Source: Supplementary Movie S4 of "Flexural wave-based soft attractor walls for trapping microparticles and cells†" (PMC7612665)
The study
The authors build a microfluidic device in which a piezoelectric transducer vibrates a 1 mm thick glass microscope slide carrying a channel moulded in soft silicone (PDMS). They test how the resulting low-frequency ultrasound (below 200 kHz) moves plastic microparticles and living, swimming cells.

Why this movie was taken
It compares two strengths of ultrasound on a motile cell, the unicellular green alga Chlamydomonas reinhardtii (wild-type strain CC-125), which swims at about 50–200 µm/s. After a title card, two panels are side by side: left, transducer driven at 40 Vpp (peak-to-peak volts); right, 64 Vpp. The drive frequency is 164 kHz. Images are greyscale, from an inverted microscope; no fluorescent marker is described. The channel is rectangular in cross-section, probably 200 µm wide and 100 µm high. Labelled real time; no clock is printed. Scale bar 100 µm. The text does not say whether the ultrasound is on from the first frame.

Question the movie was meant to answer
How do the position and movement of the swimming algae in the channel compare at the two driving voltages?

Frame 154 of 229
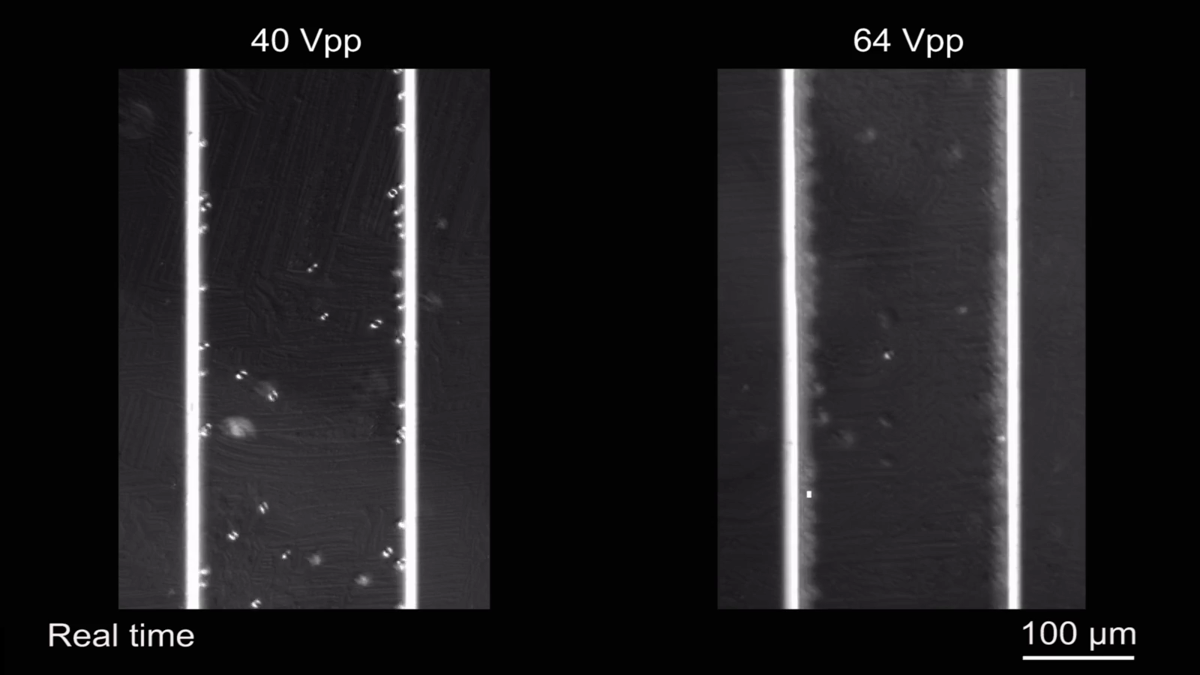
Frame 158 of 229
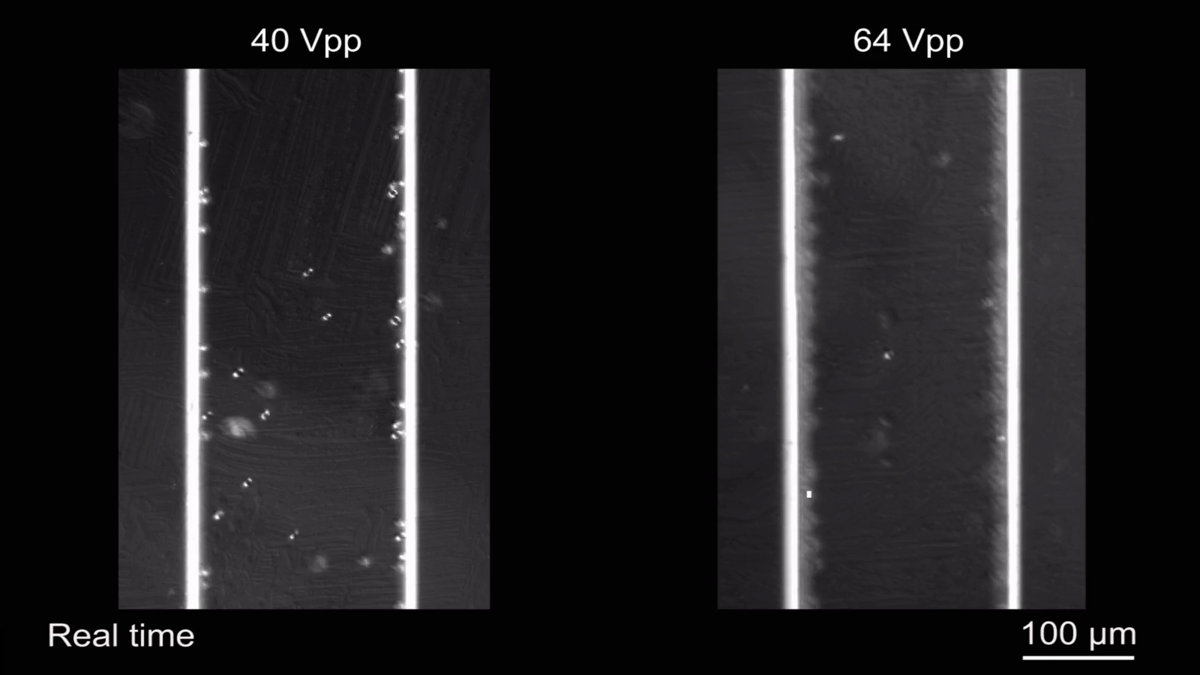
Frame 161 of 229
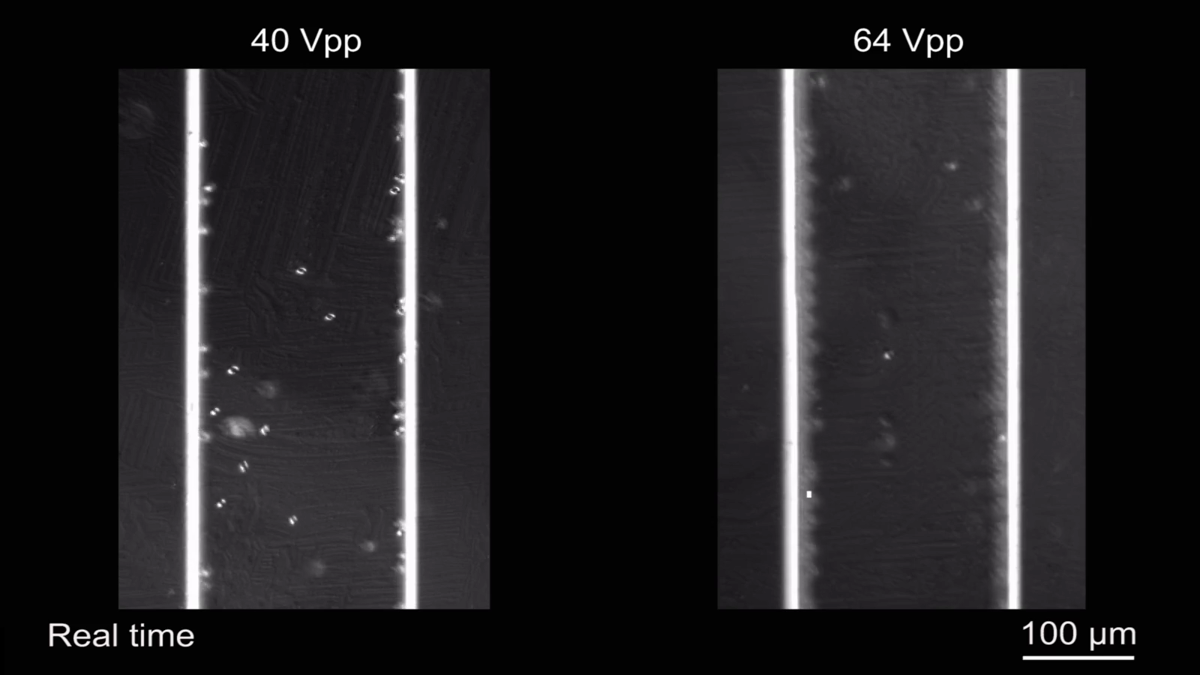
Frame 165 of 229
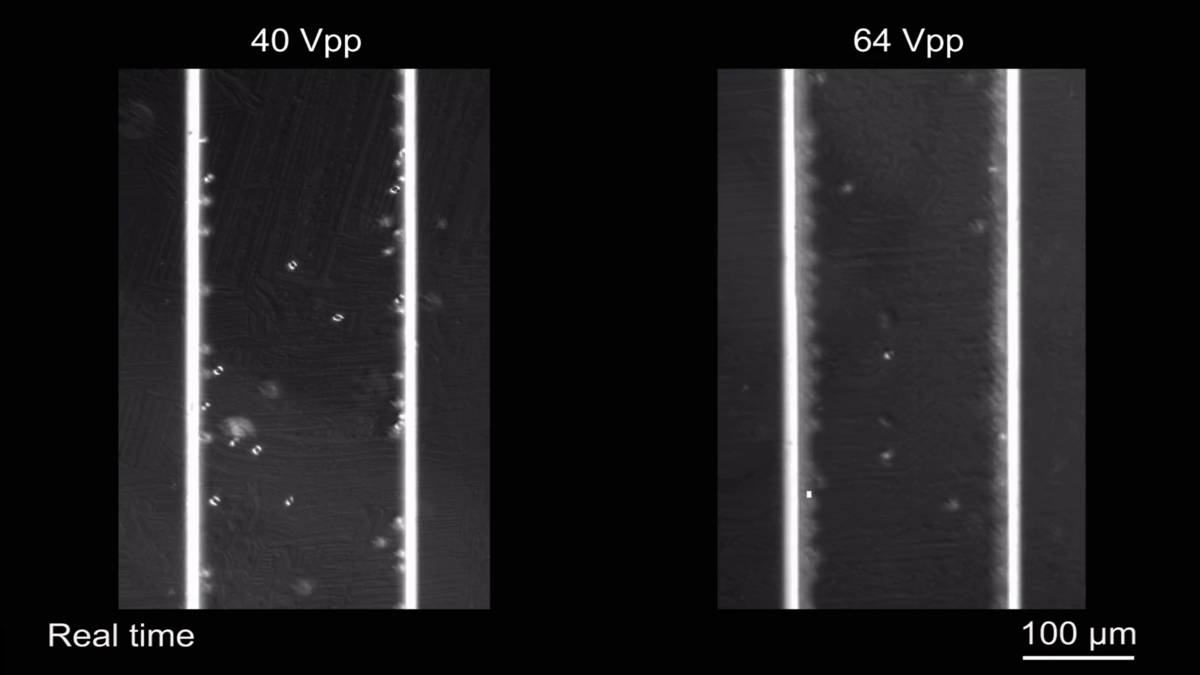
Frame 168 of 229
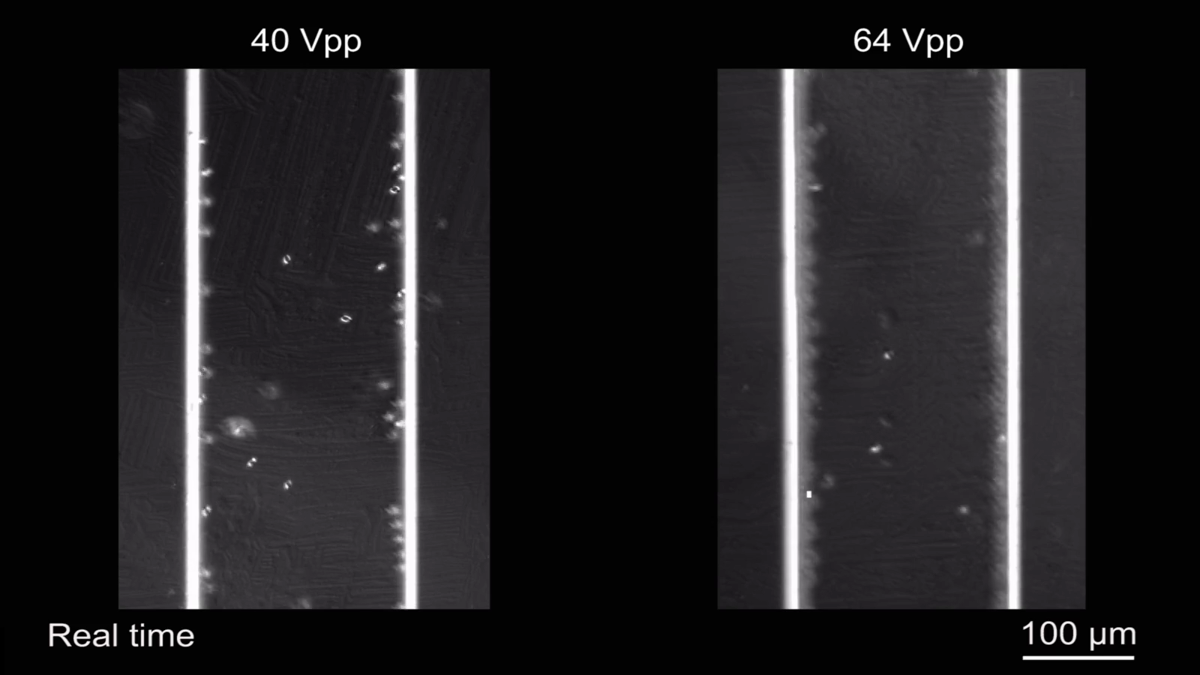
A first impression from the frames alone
Out-and-back loops between depths at the stronger drive. Seen: several algae leave a layer blurred and slowly, pause or turn some tens of µm out, sharpen, then return to the same wall in lengthening steps much larger than those on the way out. Examples are 152-171, 178-206 and 186-209. Known: at low Reynolds number, speed follows instantaneous force plus local flow. Inference: a pull depending only on distance would slow exit and speed return, but would not require a systematic focus change. Repeated depth switching suggests either a depth-structured acoustic force or a cross-sectional streaming roll that carries cells out at one depth and back at another. The background describes trapping, not a circulation of escapers.

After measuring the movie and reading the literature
Algae circle back to walls under ultrasound
Under ultrasound, the algae that leave the wall drift out blurred and come back sharp to the same wall, probably because a rolling flow carries them, and the authors drew these loops in a figure but called them trapping.

What was not tested comes first: no tracer beads, dead cells or cross-section view exist at 164 kHz, so the cause of these loops is inferred, and blur gives no sign of depth.

What is seen is firm. In the 64 Vpp clip, 10 departures from the wall could be tracked; 9 completed a loop to the same wall and none passed the midline. At matched distances, all 9 were sharper and brighter on return. Peak return speed was higher in 8 of 9, with one tie, reaching 568 µm/s, beyond the swimming range. Whole-leg averages were faster on return in only 5 of 10, so the asymmetry is a final sprint. Fixed marks stay sharp throughout.

The control is Movie S3, in the same code. Wallward velocity rises with sharpness in 11 of 12 tracks at 64 Vpp and 14 of 15 in S3 with ultrasound on, but 25 of 54 with it off. Two results cut against a simple story. At 40 Vpp similar loops occur (13 of 14 sharper on return), though the return is not faster (6 of 14) and the per-track link is weaker (12 of 19). With ultrasound off, 7 of 8 wall excursions also had a higher sharpness ratio on return, although only 2 of 8 were brighter. The per-track link and brightness, not that ratio, carry the claim.

The reader proposed a depth-structured force or a streaming roll. I favour the roll, at about 70%. The authors' simulation has flow running outward along the floor, up the wall, inward at the ceiling and down the centre, and particles up to about 10 µm circulate in it. If the focal plane is near the floor, this gives a sharp sweep to the wall and a blurred drift back. Simulated streaming (60 µm/s, 105 kHz) is slower than seen, and 10 µm beads at 105 kHz do not loop. A depth-sorted radiation force plus swimming remains possible.

Little is new. Fig. 6b draws these loops, with the out-of-focus legs dashed, and calls them trapping, while the text says that all cells were stably trapped. The nearest other papers opened, PMC7143328 and PMC7089712, describe the same competition for passive particles. What is left is a small measured caveat: tracked escapers circulate back rather than stay put. Tracers and immobilised cells at 164 kHz, filmed in cross-section, would decide the mechanism.

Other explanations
1. Depth-structured radiation force without a roll, swimming supplying the outward leg (about 20-25%). For: radiation force varies over the cross-section (Fig. 3a), cells swim, and outward speeds (typically about 100, up to 297 µm/s) are mostly within or near swimming range. Against: the blurred third of points moves outward on average (-105 µm/s at 64 Vpp) and motion is strongly across the channel (|vx|/|v| 0.88; 0.76 with ultrasound off). Not excluded.
2. Swimming against a pull that depends only on distance (under 5%). Against: it predicts no focus-direction link.
3. Focus drift, stage movement or splice (under 1%). Against: fixed marks stay sharp.
4. Motion blur (under 1%). Against: the fast points are the sharp ones.
5. Ordinary swimming loops near walls (under 3%). For: complete loops and a higher sharpness ratio on return (7 of 8) also occur with ultrasound off. Against: brightness higher on return in only 2 of 8, per-track link 25 of 54, and peak return speeds stay at or below 197 µm/s.

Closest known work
Nearest, opened: the source paper PMC7612665. Same: the loops are drawn in Fig. 6b with out-of-focus legs, and a matching roll is simulated. Left as new: the numbers (focus-direction link with an ultrasound-off control, speeds) and the suggested link between loops and roll.
PMC7143328 (opened, passages): size crossover from radiation- to streaming-driven motion and streaming rolls with a PDMS cover; MHz drive, passive beads.
PMC7089712 (opened, passages): out-of-plane streaming against radiation force over a vibrating plate; passive particles.
PMC4792924 (not opened, abstract opening): acoustic trapping of self-propelled particles.
PMC6190298 (not opened, abstract): models of PDMS-walled devices.
Seven searches gave no paper on live algae carried round a streaming roll; the search covers only open-access titles and abstracts.

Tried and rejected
Drift, splice and motion blur, as above. Mean leg speed as evidence: 5 of 10, not used. Per-excursion sharpness ratio as an ultrasound-specific sign: 7 of 8 with ultrasound off, dropped in favour of brightness and the per-track link. A check was labelled sharpness but used smoothed brightness (6 of 14 higher on return at 40 Vpp, 1 of 8 with ultrasound off, 9 of 9 at 64 Vpp); a check repeats it with sharpness ratio and peak. A link limited to the stronger drive: rejected, since 40 Vpp shows it too, though the smoothed-brightness and per-track tests there are not significant. A return-speed excess at 40 Vpp: only 6 of 14, two ties, so that part is not seen there. The pooled p of 0.000 in a check is from 500 sign flips and should be read as below 0.002. Duplicate and frozen S3 frames removed. S1 beads: no return, at another frequency. S6 viewed, rotation not measured.

